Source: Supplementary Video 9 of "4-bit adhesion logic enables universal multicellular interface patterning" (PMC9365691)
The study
The authors give E. coli (MG1655) surface adhesins made from nanobodies (Nb2, Nb3) and their matching antigens (Ag2, Ag3). Nb2 binds Ag2 and Nb3 binds Ag3; the two pairs do not cross-bind. They seed strains, alone or mixed, on soft agar and film them as they grow and spread.

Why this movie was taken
It tests a seeding plan worked out by an algorithm, with seed positions restricted to the centres of the triangles of a regular triangular lattice and only two adhesin pairs available. The small round spots in the first frame are the seeded positions; which strain or mixture is at each spot is not labelled. It is a single-panel macroscopic view of one plate under LED ring-light illumination, with no fluorescent marker, so grey level reflects scattered light and also the lighting. Frames are 5 min apart; the printed clock (h:m) runs from 00:00 to 05:00, but its relation to the time of seeding is not stated. Scale bar 5 mm.

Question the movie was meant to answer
How does the appearance of the plate change over time, at the seeded spots and in the areas between them, and where?

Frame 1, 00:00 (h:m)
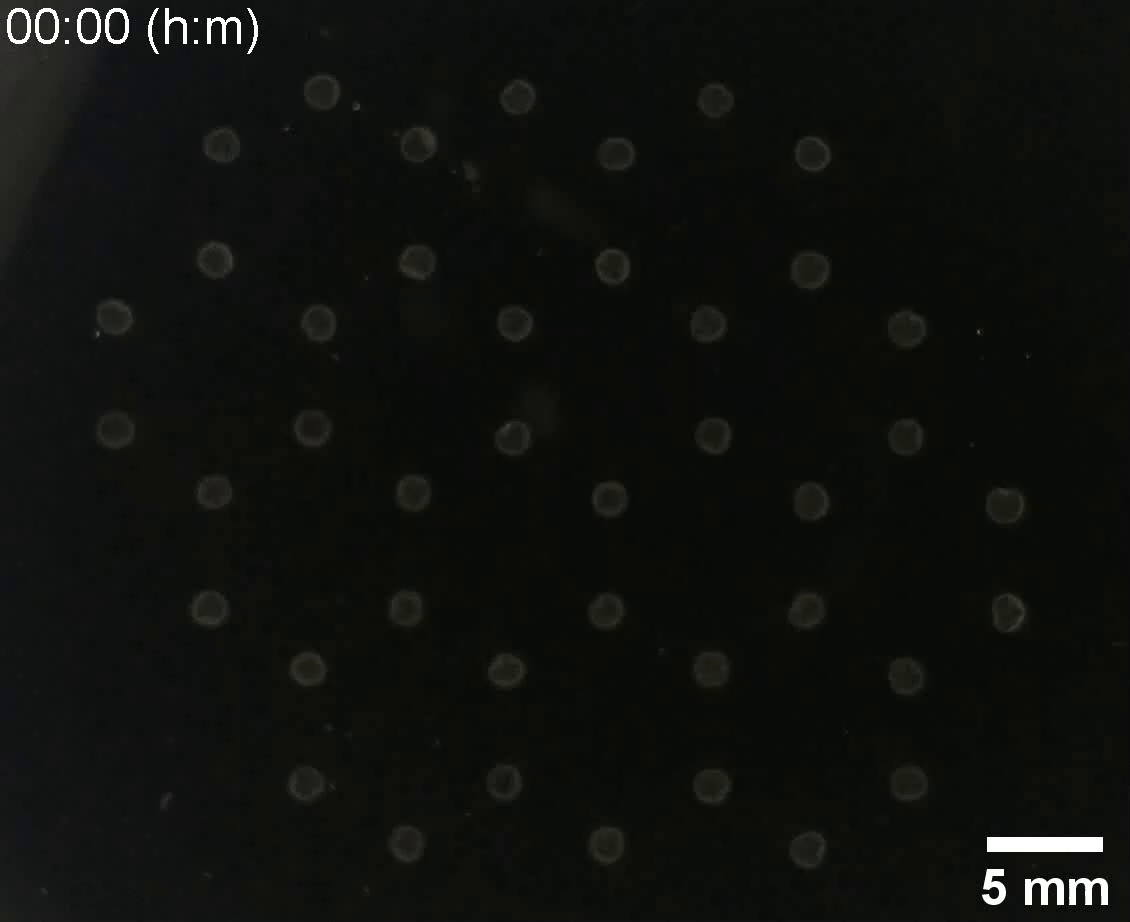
The system is a set of E. coli populations, each founded by a small inoculum on soft agar. MG1655 cells can normally grow, consume nutrients and use their flagella to spread outward, so each inoculum should become an expanding front that eventually meets its neighbours. These cells also carry a nanobody or its antigen on their surface. Nb2 can grip Ag2 and Nb3 can grip Ag3, so complementary cells that meet should stick together. Stuck cells probably swim poorly, which could change the local cell density and leave a visible boundary, whereas non-matching fronts should simply merge. The experiment asks whether seed positions and only two adhesin pairs can dictate where such boundaries form.

At this point the populations are still confined to where they were seeded. About 42 discs, each roughly 1.5 mm wide, sit about 5 mm from their nearest neighbours in a honeycomb that leaves the lattice points empty. The agar between them scatters almost no light, so no dense swarm has spread there, though sparse cells would be invisible. Each disc has a brighter rim, probably cells left at the edge of the drying drop. The discs look alike, so adhesin identity cannot be read from them.

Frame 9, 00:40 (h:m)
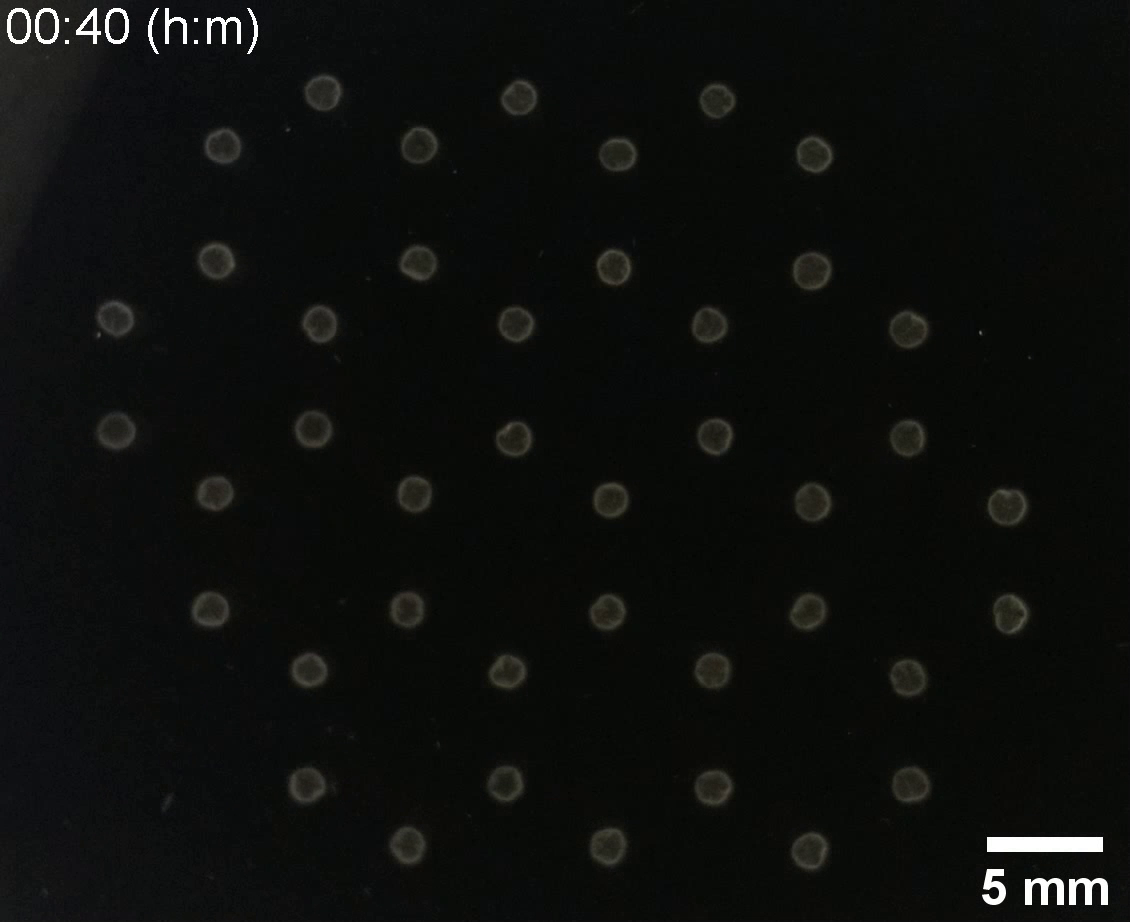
The populations are probably multiplying where they were seeded and have not yet begun to spread. The rim of a typical disc scatters nearly twice as much light above the agar as at the start, yet the discs stay about 1.5 mm wide and the agar between them remains dark. *E. coli* can double in roughly 20 to 30 minutes in warm, rich medium, so a rise of about one doubling in 40 minutes is reasonable for cells still leaving lag phase. Cells at the rim may benefit from fresh nutrients just outside, adding to the ring left by drying. Clearing condensation could contribute some contrast, but the faint haze was gone within five minutes while the brightening continued.

In semisolid agar, *E. coli* range expansion depends on motile cells following nutrients that the population itself consumes (PMC8903832, PMC9491160), so cells probably have to become numerous enough to set up a gradient before a front can leave. With neighbouring populations still separated, adhesion between them cannot yet be tested, and the similar brightening of all discs does not distinguish strains.

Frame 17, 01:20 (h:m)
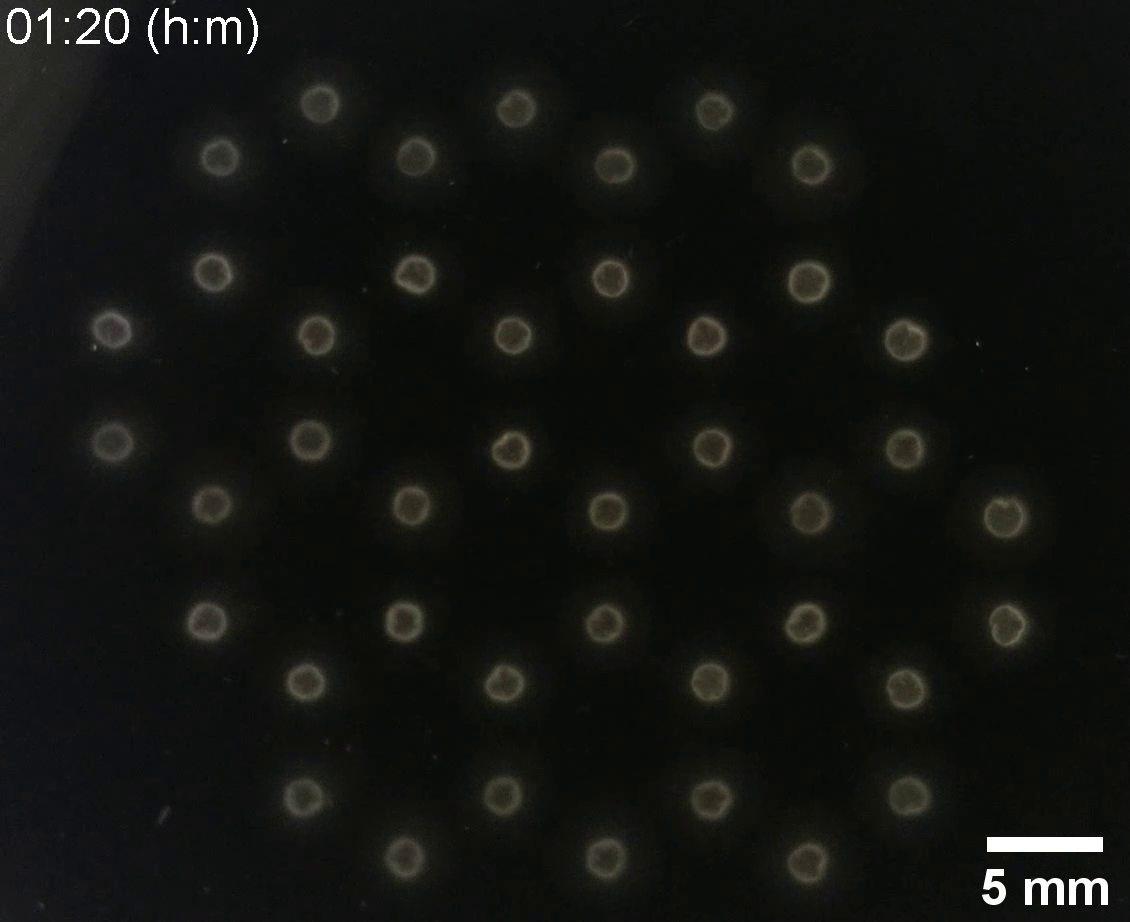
The populations have started to expand: motile cells are leaving the seeded discs and spreading through or over the surrounding soft agar as a sparse pioneer layer. Until about 01:00 the discs mostly brightened in place. A soft halo then appeared around every one, and by 01:20 it reaches about 0.8 to 1.7 mm past the disc edge. Division pushing cells outward could not move an edge that far in about 20 minutes, so flagellar motility probably drives it.

The discs no longer behave alike, though the difference is one of degree. Seeds of the outer top and bottom rows and one right-interior seed have the widest halos and the dimmer, softer rims, as if cells were draining outward, while seeds with bright, sharp rims have narrower halos. The slower ones could differ in strain, inoculum density or local wetness. Complementary mixtures whose cells already stick together are possible but not needed: in the study's two-seed movie (Supplementary Video 1), single-strain seeds also keep a compact core, with or without adhesion. Dark agar still separates most halos, and no boundary between neighbours is visible yet.

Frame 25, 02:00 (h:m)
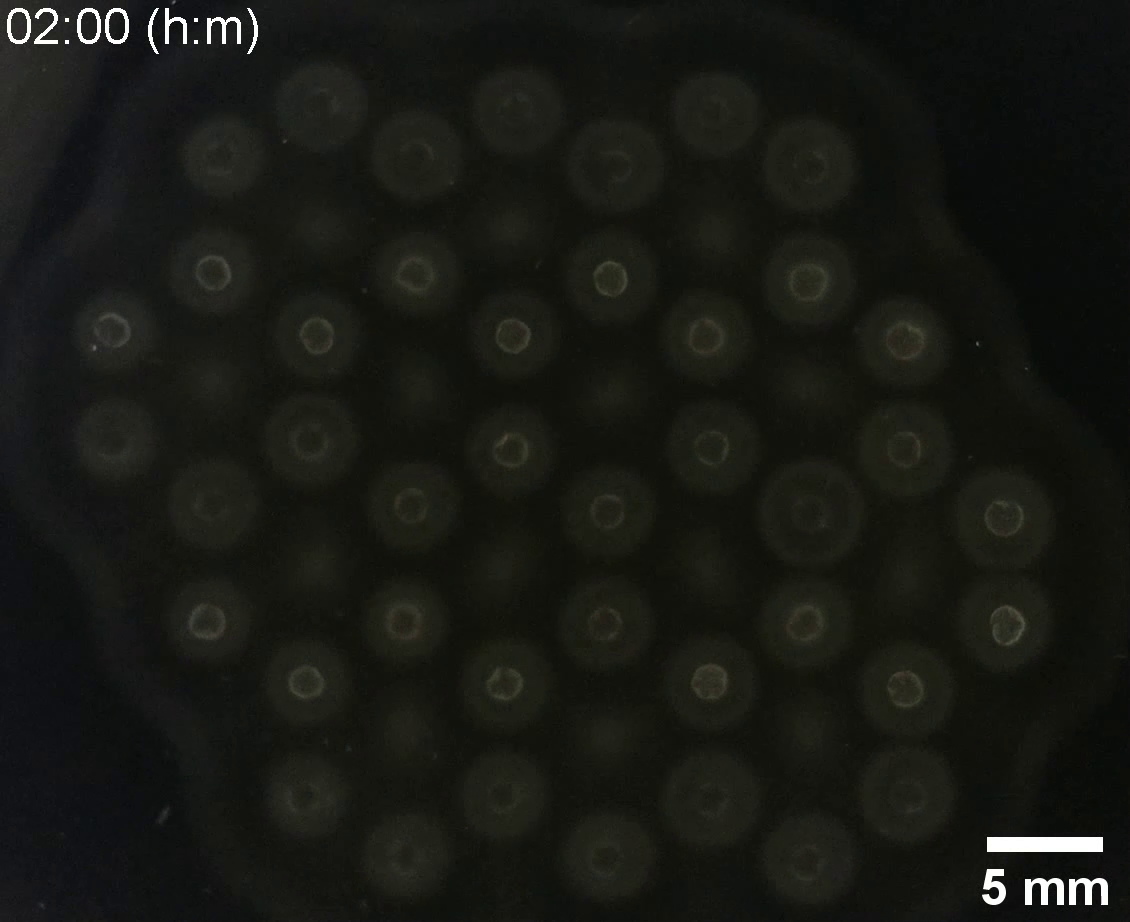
The separate swarms have joined into one colony, and a denser second population is now spreading behind the sparse pioneer layer. Neighbouring pioneer fronts met between about 01:25 and 01:30, leaving cell-poor holes at the unseeded lattice points. Cells closed these between 01:45 and 01:50, and each lattice point now scatters clearly more light than the midpoints between seeds, probably because cells from six fronts converge there. The colony's scalloped outer front has moved roughly 4 to 5 mm beyond the outermost seeds, too fast for growth alone.

Around each seed, cells now form a disc about 3.5 to 4.3 mm wide with a fairly distinct edge, while many seeds fade as if emptying. This is most simply a second chemotactic wave: the study's supplement describes multiple waves as cells specialise on different nutrients, and its adhesion-free plate (Supplementary Video 1) shows the same faint-then-dense sequence, so adhesion is not required. Several seeds, many of them in the interior, keep bright rims, so cells there leave more slowly.

No persistent boundary marks where the pioneers met. Either adhesion is absent there, or cells are still too sparse for clusters to show; most of the denser discs remain about 1 mm apart.

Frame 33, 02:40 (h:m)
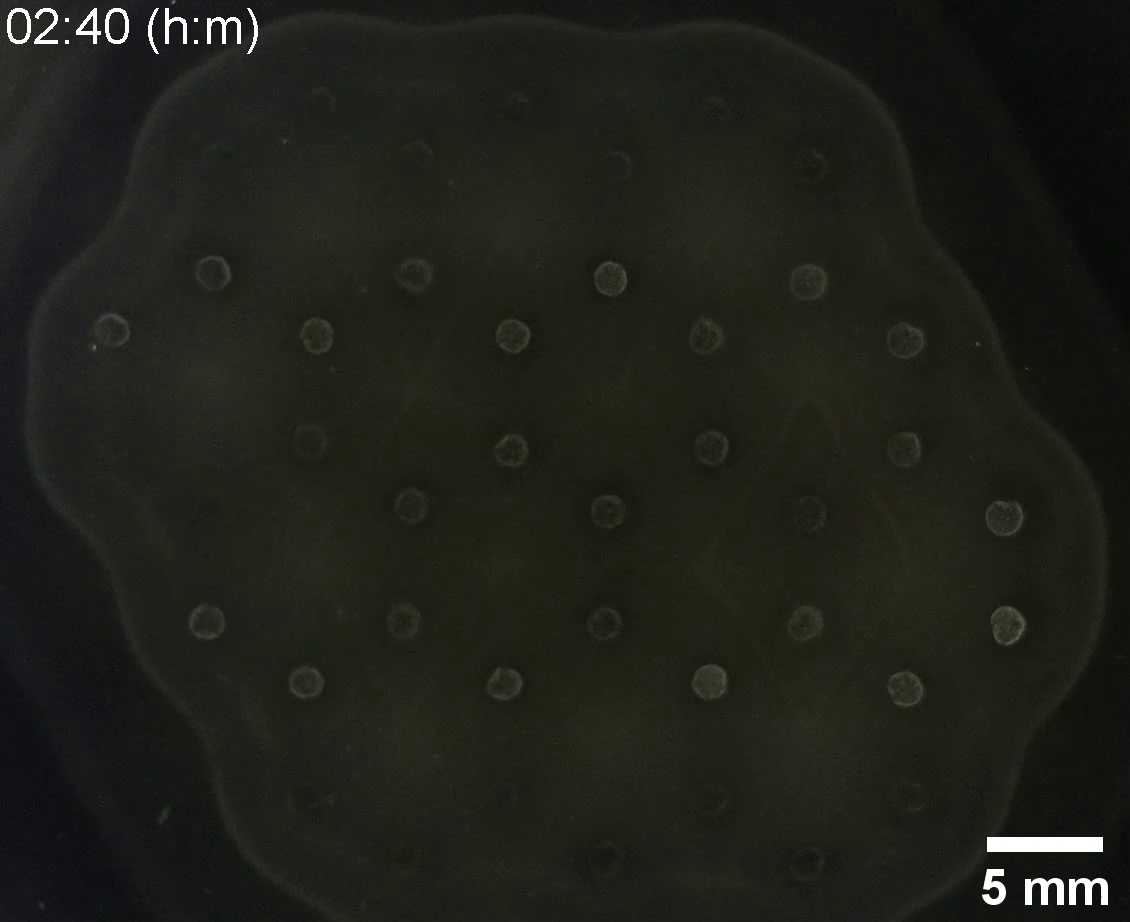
The second, denser wave of cells has now merged into one continuous swarm. Neighbouring discs touched from about 02:05, enclosed hexagonal cell-poor holes at the lattice points by 02:15, and had nearly closed them by 02:20, soonest on the right. The dense front then advanced roughly 2 mm in 40 minutes as a sharp, bright band, its scallops smoothing, while the pioneers stayed ahead. From about 02:35 a third, fainter band begins to separate behind it along parts of the colony edge. Successive bands fit chemotactic waves of cells using different nutrients, as the study's supplement describes.

Most seeds in the outer rows at the top and bottom, and a few elsewhere, have almost emptied, whereas many interior ones persist as compact discs. In other *E. coli* expansions in semisolid agar, less motile cells stay behind and keep growing (PMC9491160); adhesion could also hold cells here.

Most collision lines vanished, but faint arcs appear at about 02:30 to 02:35 around one dim right-interior seed, whose dense disc was among the largest and among the first to touch its neighbours. By 02:40 fainter traces also mark other contacts, including one upper arm at the left. These are probably the first adhesive interfaces, with complementary cells clumping, though still too weak here to exclude transient density ripples.

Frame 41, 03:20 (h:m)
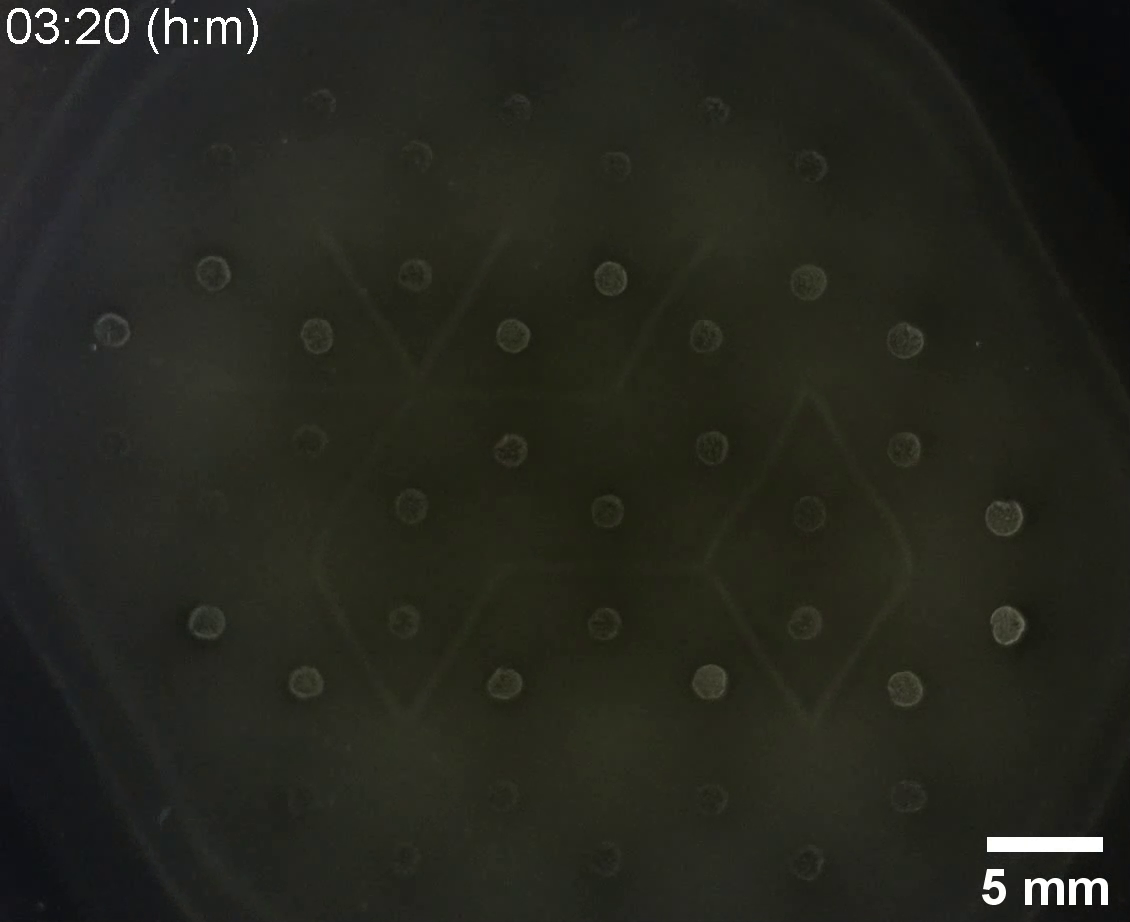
Where certain swarms met, cells are now building lasting boundaries, probably because Nb-Ag pairs hold complementary cells together in clumps that scatter more light than free swimmers. By 02:50 the arcs have straightened into a rhombus around two right-interior seeds, and most of the remaining network is already traceable, including a V open at the top, a separate upper arm, a lower zigzag and faint horizontal links. The lines then sharpen together, and by 03:20 a last, barely visible arm extends to the far left. They lie within about 0.3 mm of midway between neighbouring seeds and meet at lattice points, as nearly equal fronts would predict.

Only 13 of the contacts between neighbours form lines. The two seeds inside the rhombus share no visible border, although their swarms also met, so collision alone is not enough; this fits non-binding or identical strains. Faintly darker strips begin to flank the lines, as expected if free cells are being captured; in the study's two-seed movie (Supplementary Video 1) such a peak with troughs forms on the adhesion plate, and only a broad dim zone on the adhesion-free one.

The lines stay put while the dense front advances about 3.5 mm, with a third band behind it around much of the colony, which argues against passing ripples. The front loses most of its scallops; chemotaxing *E. coli* fronts smooth in this way because bulges exposed to more attractant respond to it more weakly (PMC8903832).

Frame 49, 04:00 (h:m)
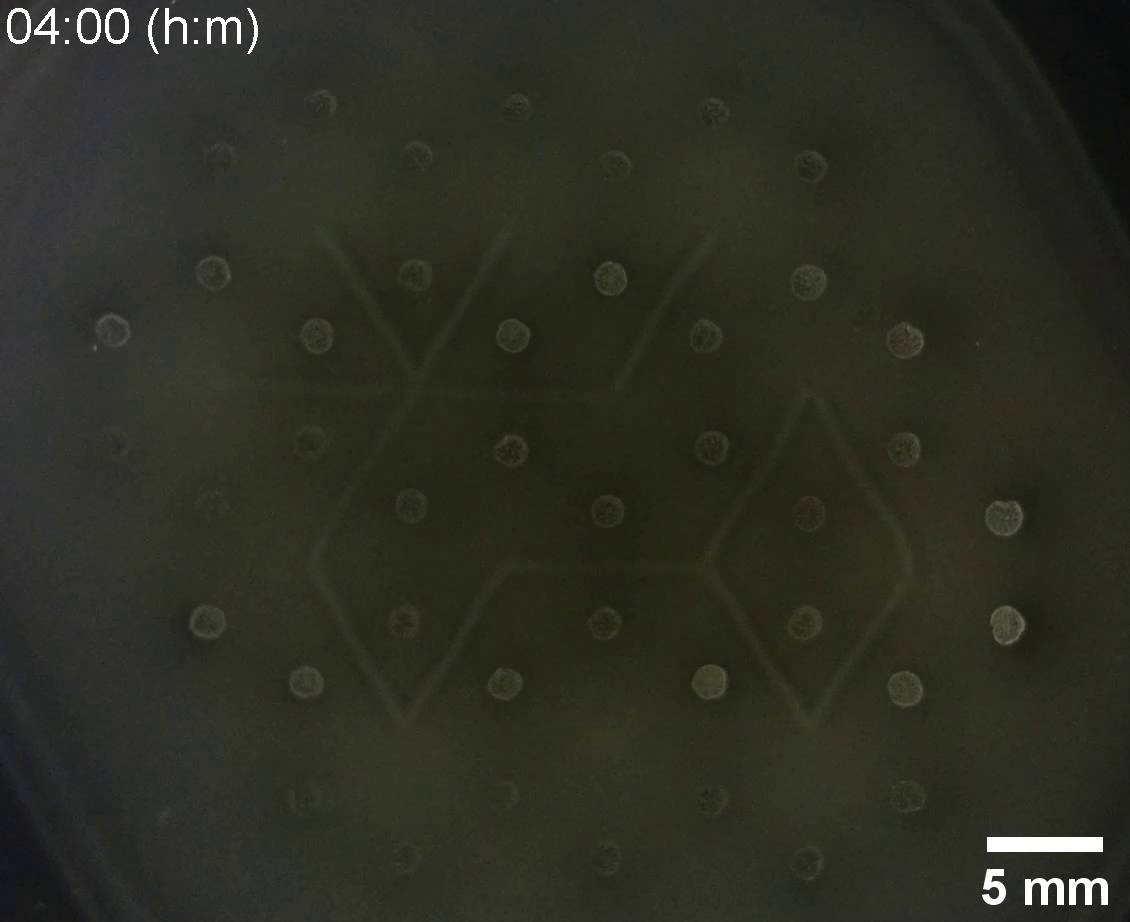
Cells bound by the adhesin pairs are probably still accumulating where complementary swarms met. Existing boundaries gain contrast in place, the strongest by nearly 70 percent and mostly before about 03:45, after which the rise slows. The far-left arm, barely traceable at 03:20, becomes clear, but no new course appears, so the strains' layout had already set the pattern. The strips beside the lines grow darker relative to the lawn as the lines brighten. That fits capture of free cells from both sides better than division within the line alone, although growing aggregates could contribute.

The network's shape reveals binding specificity. Five boundaries converge at one left-interior lattice point, but the sixth neighbouring pair leaves no line. The three upper arms and the far-left arm end freely rather than closing around a territory, so the swarms beyond their tips probably match neither side. Simple mutual avoidance between all strains would not leave such open ends. The three horizontal segments stay the faintest, perhaps from weaker or fewer bonds, though the direction of lighting could also matter.

Meanwhile, the dense front advances a little over 3 mm, partly out of view, with the third band following. Most cells there evidently remain motile, so clumping stays local while the swarm keeps expanding.

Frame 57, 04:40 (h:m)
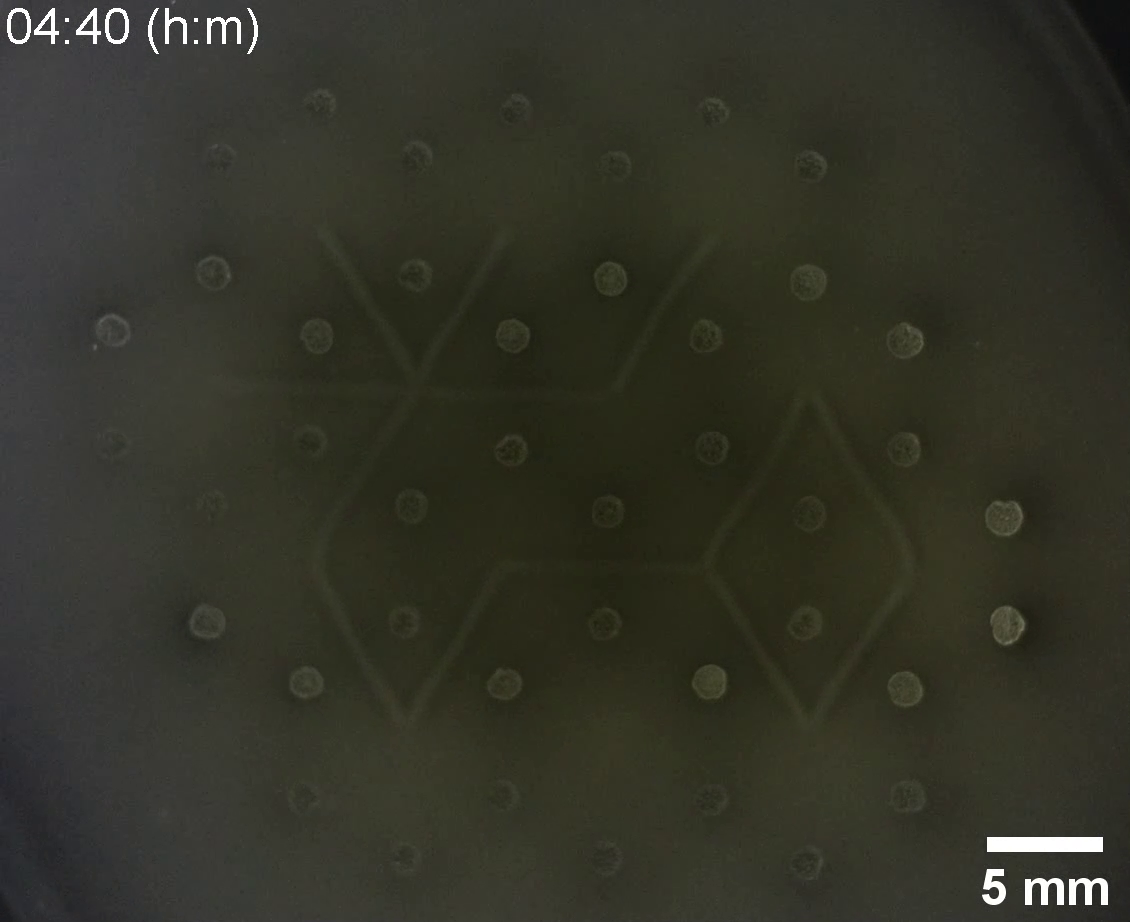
The cells have settled into a stable pattern: clumps at the boundaries hold their positions while free swimmers carry the colony outward. Every line keeps its course and its width of about 0.5 mm, no new line forms, and the three upper arms and the far-left arm still end freely at the same points. Contrast has stopped rising, on faint and strong boundaries alike, and the darker flanking strips no longer deepen. Fewer unbound cells may now be arriving to be captured, or growth of the surrounding lawn may be masking further accumulation.

A boundary that neither drifts nor broadens suggests that adhesion anchors cells where they meet. Crossing cells probably bind partners before getting far, although depleted nutrients or motility loss could also freeze the pattern.

Outside it, the dense front moves between 2.5 and 3 mm further and remains in view only at the upper right, with the third band now little more than 1 mm behind it, so the colony as a whole has not stopped swimming. Several seeds remain compact, consistent with cells that stay behind.

